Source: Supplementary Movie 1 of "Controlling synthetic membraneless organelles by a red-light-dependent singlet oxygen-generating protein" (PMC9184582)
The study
The authors build synthetic membraneless organelles from a recombinant protein, RGG-Mfp-3-RGG (RMR): a tyrosine-rich mussel foot protein domain flanked by two disordered arginine-glycine-glycine repeat domains. They study the protein condensates it forms in the test tube and in cells, and test the effect of adding WSCP, a plant chlorophyll-binding protein that makes singlet oxygen under light.

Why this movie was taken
It is part of the basic in vitro description of the condensates. It shows purified RMR, made in E. coli, in solution at 23 °C without WSCP; a companion movie shows condensates with WSCP. There are no cells, and no fluorescent marker is mentioned. The image is a single greyscale panel that looks like transmitted light (the imaging mode is not stated for this movie); the round bright objects with dark rims are RMR condensates. The file has 27 frames of 100 by 100 pixels. Frame interval and total duration are not stated, and no clock is printed. Scale bar 1 µm.

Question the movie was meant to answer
How do RMR condensates behave over time at 23 °C, in shape, size, position and relation to their neighbours?

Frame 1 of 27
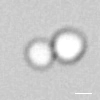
RMR has separated from the buffer into protein-rich condensates, and two of them now sit side by side with their edges meeting but their interiors still distinct. Each droplet is a crowded, water-containing network of RMR chains with no membrane around it. In other RGG proteins, arginines and tyrosines on disordered chains hold such networks together through many weak, short-lived contacts, along with charge interactions. The tyrosine-rich Mfp-3 domain between the two RGG domains probably adds more of these contacts.

Both droplets are nearly round, about 1.7 and 1.9 µm across their rims, as expected if interfacial tension minimises the surface of a liquid, although a round outline alone cannot rule out a gel. The contrast presumably comes from the protein-dense phase refracting light more than the buffer.

The pair tests how fluid RMR is at 23 °C: liquid droplets should join and relax into one sphere, as droplets of two joined RGG domains without Mfp-3 do rapidly (PMC6065366), whereas aged or gelled ones would stick or stall as a doublet. The rims overlap into two dark spots flanking a paler gap at the contact, which could be the start of a bridge or merely overlapping optical halos, perhaps with the droplets at slightly different heights. Fusion is therefore not yet established.

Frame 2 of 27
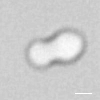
The two RMR condensates have fused: one continuous protein-rich phase now runs through a broad neck, and a single rim encloses both lobes. This settles the earlier doubt, since overlapping halos or stacked droplets would not produce an open bridge about 1.4 µm wide between rims, more than half the width of the larger lobe.

The neck widened within one frame interval while the far ends of the pair barely moved. That order fits capillary-driven coalescence: the sharply curved notch at the contact is where interfacial tension pulls hardest, so it probably draws RMR inward from both lobes before the whole body shortens. For this to happen, contacts between RMR chains must break and re-form quickly enough for the network to flow, which argues against a rigid gel. Without a frame interval, no viscosity can be derived.

The interiors look dimmer, most likely because the changed shape focuses light differently, so this need not mean diluted protein.

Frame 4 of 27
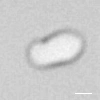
The fused RMR condensate is filling in its waist, and its surface is smoothing toward a single elongated body. The neck grew only from about 1.4 to 1.6 µm over two frame intervals, slower than its opening. That fits capillary flow in a liquid: as the notch blunts, its curvature falls and the pull of interfacial tension weakens. The far ends have drawn in only slightly, perhaps 0.1 µm, so RMR is still mainly filling the waist, with whole-body shortening just beginning.

The relaxation is lopsided. One side of the waist flattened first and is now nearly straight, while the opposite side keeps a small, sharp notch next to the smaller lobe. Two free, uniform droplets should smooth evenly around the neck, so something probably slows flow there: local adhesion to the coverslip, a slight tilt or height difference between lobes, or a patch of more slowly rearranging RMR. The frames cannot separate these. If the notch persists, local resistance becomes more likely.

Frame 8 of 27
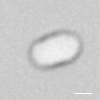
The fused RMR condensate is now shortening as a whole, the stage expected once its waist is nearly filled. Interfacial tension probably draws RMR from both rounded ends toward the middle, which reduces the surface area. The long axis has fallen from about 3.4 to 3.1 µm between rims over four frame intervals, with both ends moving inward gradually, while the waist has widened from about 1.6 to nearly 1.8 µm.

The notch did not fill gradually. Its deepest point stayed in place through frame 7 while the rest of the body shortened around it, then moved outward by roughly 0.1 µm within one frame interval, so that by frame 8 this side is almost straight and the body is a blunt capsule. Smooth viscous levelling should shrink such a notch a little at every step, so a local hold that let go fits better, for instance a weak contact with the coverslip. A small tilt of one lobe, or a stiffer patch of RMR that yielded, remain possible. Either way the hold was temporary, which argues against a permanently gelled seam.

The condensate is still clearly elongated, so relaxation to a sphere has yet to be shown.

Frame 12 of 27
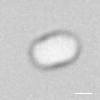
The fused RMR condensate is still rounding up, but more slowly. Its long axis fell from about 3.1 to just under 3.0 µm over four frame intervals, roughly half the previous loss. The slowing is what a viscous liquid should show near equilibrium, since tension pulls less hard as the ends and sides become more equally curved. It could also mean the RMR network is stiffening, but the shape has not stalled, so nothing requires that yet.

The end from the larger droplet drew in gradually, about twice as far as the smaller lobe's end. The side that lost its notch has hardly moved since frame 8 and remains flattened. The smaller lobe and this flank may therefore be lightly held by the coverslip, although drift of the whole body could contribute. The waist gained only slightly, from about 1.8 to 1.9 µm, about what constant volume requires.

If volume is conserved, two droplets of these starting sizes should end as a sphere about 2.3 µm across. The present outline, taken as circular in cross-section, encloses about that volume, so RMR is being redistributed rather than lost.

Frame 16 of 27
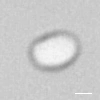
The fused RMR condensate keeps relaxing toward a sphere, now mainly by bulging sideways. The flank opposite the old notch, nearly straight through frame 13, becomes convex at frame 14 and goes on moving outward through frame 16. The waist widens from about 1.9 to 2.0 µm, while the long axis shortens by less than 0.1 µm, so the aspect ratio falls from roughly 1.6 to 1.4. The network can therefore still flow and has not locked into a gel.

The pace and the one-sidedness are informative. This flank had barely moved since frame 8, and its largest step, nearly 0.1 µm, falls between frames 13 and 14, with smaller steps after it. A free, uniform liquid drop should round off on both sides with each step smaller than the last. Here the former notch side and the smaller lobe's end stay put, so the body grows away from a side that seems to be held, perhaps by the coverslip.

The dark rim also thickens during the bulge, so a slight roll or a change in height may exaggerate the widening. The bright interior's edge moves outward on the same flank too, though, so the bulge is not only a broader halo.

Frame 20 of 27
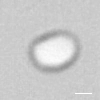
The fused RMR condensate is still flowing toward a sphere, now in small steps. Its long axis has shortened from about 2.9 to 2.8 µm while its waist has widened from roughly 2.0 to 2.1 µm, bringing the aspect ratio down from about 1.4 to 1.35. Each change is close to one pixel, but an end drawing in while a flank moves out is what interfacial tension should produce in a liquid of constant volume. Most of the outward movement is over by frame 18.

The rearrangement stays one-sided. The end from the larger droplet and the flank opposite the old notch do most of the moving, while the flank that carried the notch keeps its place and is still flatter than the rest. Weak coverslip adhesion or slow rearrangement of RMR contacts could be responsible. In other work, RGG-GFP-RGG condensates wet and stick to untreated glass (PMC12606568), so adhesion is realistic here, although the surface used is not stated. The low rate alone does not indicate gelation, because the capillary driving force falls as the drop rounds.

The interior has brightened slightly, probably because a rounder body, or one at a slightly different height, focuses light differently rather than because protein has become more concentrated.

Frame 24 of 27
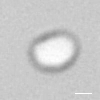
The fused RMR condensate barely changes shape over these four frames. It remains a single egg-shaped body about 2.8 by 2.1 µm, and the differences are close to the flicker between neighbouring frames. Its steady overall size gives no sign that protein is dissolving or being added.

This pause does not show that RMR has gelled. If rounding kept slowing in proportion to the remaining elongation, each axis should change by only about one pixel here, which is hard to detect. A very slow liquid and a stalled one would therefore look alike.

The flatter flank is more telling. In a free, uniform drop, such local irregularities should relax at least as fast as the overall elongation, yet this one has held its shape and place since frame 8, and the smaller lobe's end has scarcely moved since frame 12. Some local hindrance is therefore likely, perhaps coverslip adhesion or a patch of slowly rearranging RMR, although a tilted body could also look lopsided. Full relaxation to a sphere remains unproven.

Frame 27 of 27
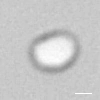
The fused RMR condensate ends the movie almost round but not spherical. Its long axis has stopped shortening at about 2.75 µm, and its width, about 2.1 µm, has gained no more than a pixel since frame 20. Rounding has slowed somewhat more than proportional relaxation from the earlier frames would predict, which leans toward a near-stall, but the shortfall is only one or two pixels. Very slow capillary rounding cannot be excluded. The flatter flank persists in its place, leaving local hindrance, such as coverslip adhesion or slowly rearranging RMR, as a possible cause.

If volume was conserved, these dimensions imply a depth of roughly 2.1 µm, about the same as the visible width. The condensate is then a short, plump ellipsoid rather than a flattened pool, so any hold on the glass is probably a small contact rather than broad wetting, although small errors in locating the rims leave room for a somewhat flatter or taller body.

Overall, two RMR droplets opened a neck quickly, filled the waist, then shortened more and more slowly. This supports a viscous, liquid-like protein network at 23 °C, possibly with some elasticity or surface sticking. Without a frame interval, its viscosity remains unknown.

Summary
RMR chains form a dense, membraneless phase, probably held together by many weak contacts between arginines, tyrosines and charged residues. If those contacts keep exchanging, the network can flow, and interfacial tension can drive touching droplets to reduce their shared surface.

At frame 1, two nearly round condensates, about 1.7 and 1.9 µm across, sat edge to edge. By frame 2 they shared one interior through a neck about 1.4 µm wide. The waist filled through frame 4, leaving a notch on one side that stayed in place until frame 7 and vanished within one interval at frame 8. The body meanwhile shortened from about 3.4 to 3.1 µm between frames 4 and 8, then more slowly. The opposite flank started to bulge between frames 13 and 14 and kept moving outward until about frame 18, and the aspect ratio reached about 1.35 by frame 20. Little changed afterward, and the condensate ended as an egg-shaped body of about 2.75 by 2.1 µm. Its volume, taken as circular in cross-section, stayed close to that of the two starting droplets. No clock or frame interval is given, so these stages cannot be converted to seconds.

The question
At 23 °C, neighbouring RMR condensates coalesce and their merged body rounds up, as expected for a viscous, liquid-like protein phase. Fusion is answered clearly: frame 1 shows separate interiors and frame 2 one interior. Rounding is also clear from frames 4, 8, 12, 16 and 20. The body shortens and widens while both original droplets contribute to one condensate. It neither wanders nor turns; its centre shifts only about 0.2 µm, because one end and one flank do most of the moving.

The full answer is only partial. Frames 20–27 show very slow rounding or a stall, and the sphere of about 2.3 µm expected from the starting volume is not reached. One fusion event without a timescale cannot give viscosity, separate liquid from viscoelastic behaviour, or show how typical this pair is.

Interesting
1. The flank that carried the notch held still, let go within one interval at frames 7–8, and then stayed flatter and in the same place to frame 27. A surface contact that partly released fits, but the fusion seam may retain slowly rearranging RMR, or a tilted body may look lopsided. I am confident of the persistence, unsure of the cause. Two-colour labelled droplets, photobleaching across the seam and optical sectioning would separate these.

2. The end from the larger droplet drew in almost twice as far as the smaller lobe's end, which scarcely moved after frame 12, and only the flank opposite the notch bulged outward. A drop free in solution should relax about a fixed centre, so coverslip adhesion near the smaller lobe is plausible. In the companion movie with WSCP, many condensates wander and pass through focus, which this one does not, and RGG-GFP-RGG condensates wet untreated glass in other work (PMC12606568). Rolling or a height change could still add to the bulge, since the rim thickened at the same time. Confidence in the one-sidedness is high, in its cause moderate. Fusion on passivated glass or in optical tweezers, compared with RGG-RGG lacking Mfp-3, would test it.

3. Neck opening was fast, while late rounding nearly stopped, somewhat sooner than proportional slowing predicts. Surface sticking or network elasticity may hold residual shape, though a weakening capillary force may nearly suffice. Other condensates are viscoelastic, and their fusion speed can depart from the viscosity-to-tension ratio in either direction (PMC8514506). Confidence in the slowing is high, in elasticity low. Longer timed recordings over several droplet sizes and ages, plus microrheology, would distinguish them.

